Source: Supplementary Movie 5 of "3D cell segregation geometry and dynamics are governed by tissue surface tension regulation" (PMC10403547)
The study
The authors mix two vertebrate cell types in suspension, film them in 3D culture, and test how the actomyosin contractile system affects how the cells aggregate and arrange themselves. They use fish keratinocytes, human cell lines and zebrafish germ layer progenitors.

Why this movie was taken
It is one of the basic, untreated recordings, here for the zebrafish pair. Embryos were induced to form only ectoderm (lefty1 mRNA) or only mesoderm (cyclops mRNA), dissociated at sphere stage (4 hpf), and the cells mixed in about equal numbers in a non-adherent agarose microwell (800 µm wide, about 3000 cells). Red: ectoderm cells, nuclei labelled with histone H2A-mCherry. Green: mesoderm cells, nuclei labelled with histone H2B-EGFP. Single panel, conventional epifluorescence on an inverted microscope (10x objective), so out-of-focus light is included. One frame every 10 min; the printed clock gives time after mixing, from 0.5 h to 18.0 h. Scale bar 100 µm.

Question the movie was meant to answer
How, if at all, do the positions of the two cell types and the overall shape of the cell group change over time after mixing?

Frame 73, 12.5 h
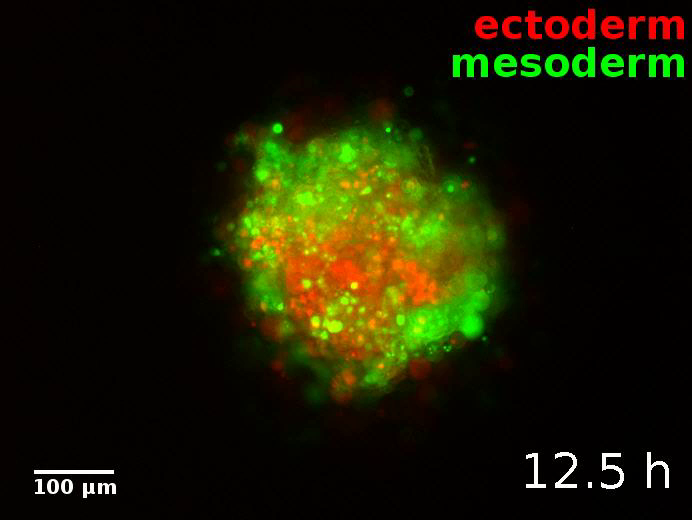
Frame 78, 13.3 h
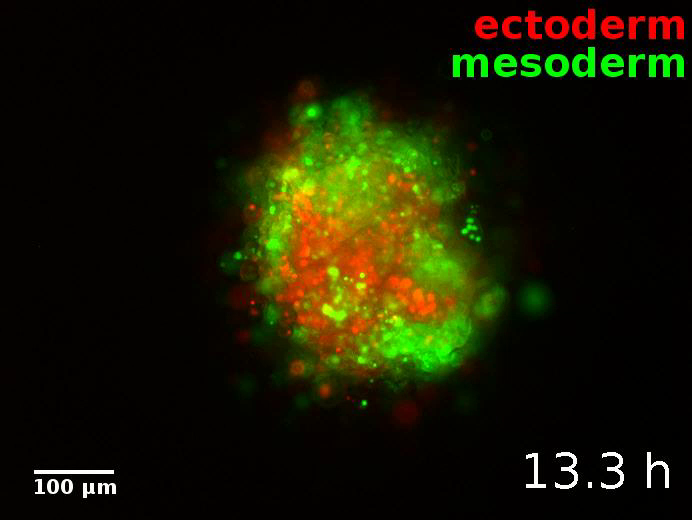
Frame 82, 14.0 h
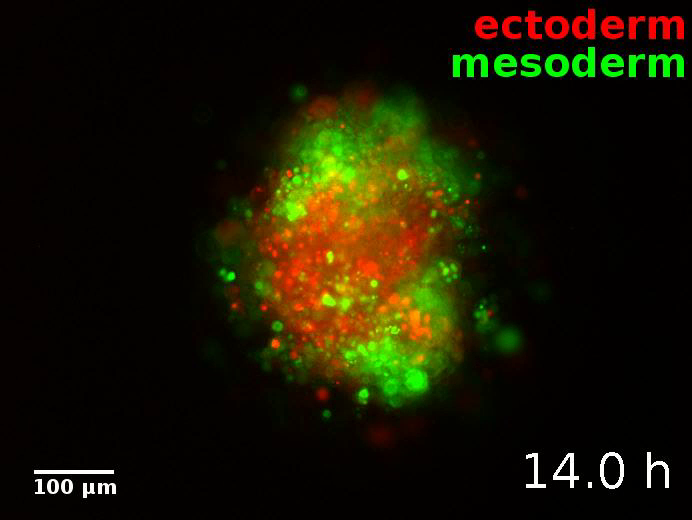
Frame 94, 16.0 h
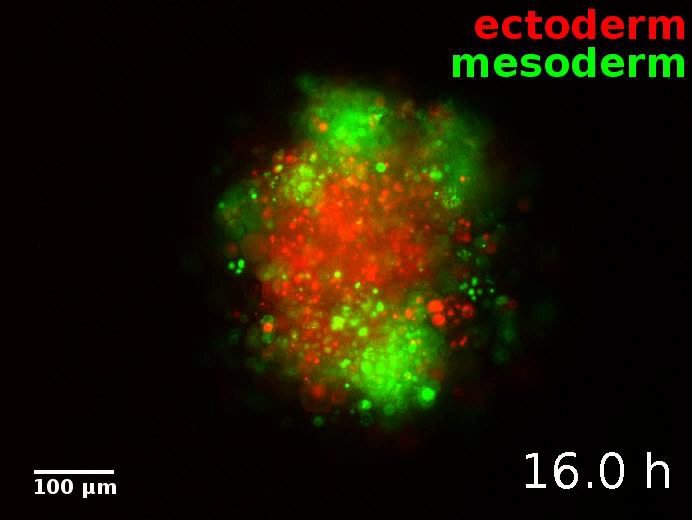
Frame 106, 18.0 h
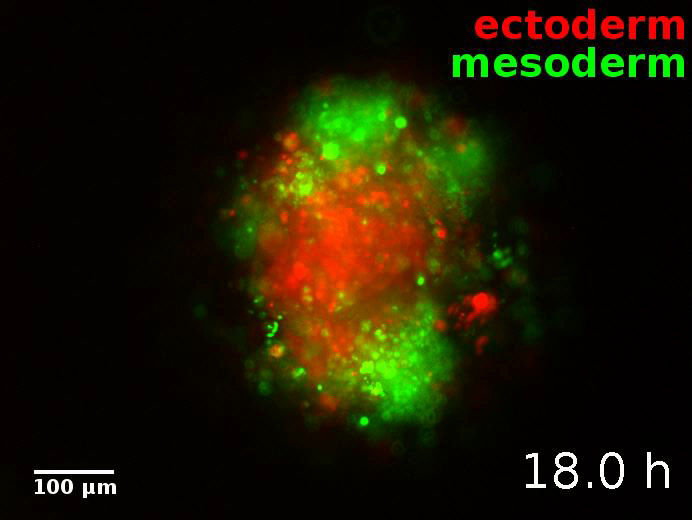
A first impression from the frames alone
An ectoderm island separated from the core seems to be expelled to the outside, not reunited with its own kind. Seen: from about 12.5 h a tight ectoderm group lies beside the dense mesoderm cap, apart from the main ectoderm domain. It stays there through 13.0, 13.5, 14.0, 14.5 and 15.0 h, partly overlapped by mesoderm signal. Large ectoderm lumps then appear at the same site at 15.5-16.0 h, move outward beside the notch, break up, and end as one bright remnant outside by 18.0 h. The notes describe the lumps and the island separately, but their shared position suggests that the island is the source. Inference: differential adhesion or tension alone would send an ectoderm island inward to join the core. Outward loss suggests that a minority group caught against mesoderm is squeezed out by contractility at its boundary, or is eliminated by death. If so, removal of misplaced cells would sharpen the boundary alongside cell movement. Chance death near the margin remains possible.

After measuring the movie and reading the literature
Ectoderm patch at the edge breaks up, sheds
In one mixed ball of zebrafish ectoderm and mesoderm cells, one patch of ectoderm at the edge lost its link to the ectoderm core, broke into small pieces as the mesoderm outside it disappeared, and ended outside the ball; cell death at a loosening edge is the simplest but untested explanation.

The tests that would decide the cause could not be run: there is no death marker, no myosin signal and no depth information, and only 1 island in 1 aggregate was followed.

The first reader linked an ectoderm island beside the mesoderm cap with red lumps later lost at the same place. The link holds. The group can be followed without a gap from frame 72 to 96, and trackers with three search sizes agree. It does not visibly rejoin the core: its distance from the core centroid goes from 104 um (fr 73) to 133 um (fr 85), stays there to frame 93, then reaches 189 um.

The description as a separated island does not hold in full. Before frame 72 it is part of the main ectoderm, and a red link to the core persists in projection through frame 83, at about two thirds of island brightness. The link weakens at 84-86 and is weakest at 94-96. The better description is a peripheral arm that was cut off.

The mesoderm outside it disappears over the same hours: outward green falls from 168 (fr 76) to 62 (fr 85) and 21 (fr 98). The island drifts outward by about 30 um in frames 76-86, which a squeezing account would allow. Then it stands still while the green edge retreats from 165 to 120 um. It breaks into small bodies at 83-90, before clear exit. Only the pieces move far.

Mesoderm debris is shed in the same notch. Loose green spots on that side go from 14 to 40, loose red from 13 to 21, which speaks against selective removal of ectoderm. Death and shedding at a loosening edge, with passive stranding, is the simplest account. Against it, nuclear condensation is not established, because spots merge and saturate and spot size recovers late, and loose counts in Movies 13 and 14 do not climb steadily.

No other zebrafish movie repeats it (0 of 3). In Movie 13 a comparable ectoderm zone beside a cap persists to 20 h, although it too moves away from the core. In Movie 3 clumps of the inner cell type stay outside and end as small pieces, so stranding of inner-type cells is not special to this pair.

The paper shows this movie only to 15 h, and no text or figure examined follows islands or loss. Loss of small misfated groups is known in Drosophila. A single, probably ordinary event of modest interest.

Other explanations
1) Passive stranding, about 25%: mesoderm withdraws into the lower cap, the notch opens, and a living ectoderm arm loses its link and is left outside. For: link lost at about 84-86 as outer green vanishes; island stationary 86-94; PFK clumps stay stranded outside in Movie 3. Against: small bodies appear before clear exit. Can combine with death.
2) Boundary contractility squeezes out or kills the trapped minority (first reader), about 10%. For: mesoderm contact, group loss, about 30 um outward shift in frames 76-86 while mesoderm still lay outside. Against: island not truly isolated until about 84; mesoderm shed too; similar zone in Movie 13 persists. Needs myosin and caspase data; none exist here.
3) Pieces from another depth or tracking swap, about 5%. Against: gap-free sequence, three tracker radii agree.
4) Unusual sub-population or poorly dissociated clump (for example enveloping-layer cells), about 5%; untested, prior knowledge.

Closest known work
Nearest opened: PMC5282066 (passages). In Drosophila discs actomyosin at the interface of differently fated cells eliminates single cells and small clones (up to about six cells) by apoptosis; middle-sized clones form cysts. Same: small group lost at a fate boundary. Differs: epithelium in vivo with myosin and caspase measured. Left as new here: only that one ectoderm patch in a vertebrate sorting aggregate was lost outward; no mechanism.
PMC5450835 (passages): same progenitor types, sorting by tissue surface tension in culture; passages read do not describe island loss.
Not opened, abstract openings only: PMC10357031 (title: elimination independent of interfacial Myosin II); PMC9917460 (JNK at such interfaces); PMC6797755 (unfit Wnt cells removed in zebrafish); PMC3046958 (Eph/ephrin detachment at ectoderm-mesoderm boundary).

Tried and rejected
Whole-frame phase correlation: uninformative, locked at zero. Polar rotation: good after about frame 83, weak at 71-72. Radial edge script stopped after frame 98, where no green passed the threshold on that ray. Spot diameters merged and saturated, reference early nuclei median 13 um, 10-90% 8-23 um, so condensation is not established. Loose-spot counts depend on the body mask. Tracing the island before frame 64 failed because of fast rotation at 54-62. 'True island' claim dropped after the red-link measurement.

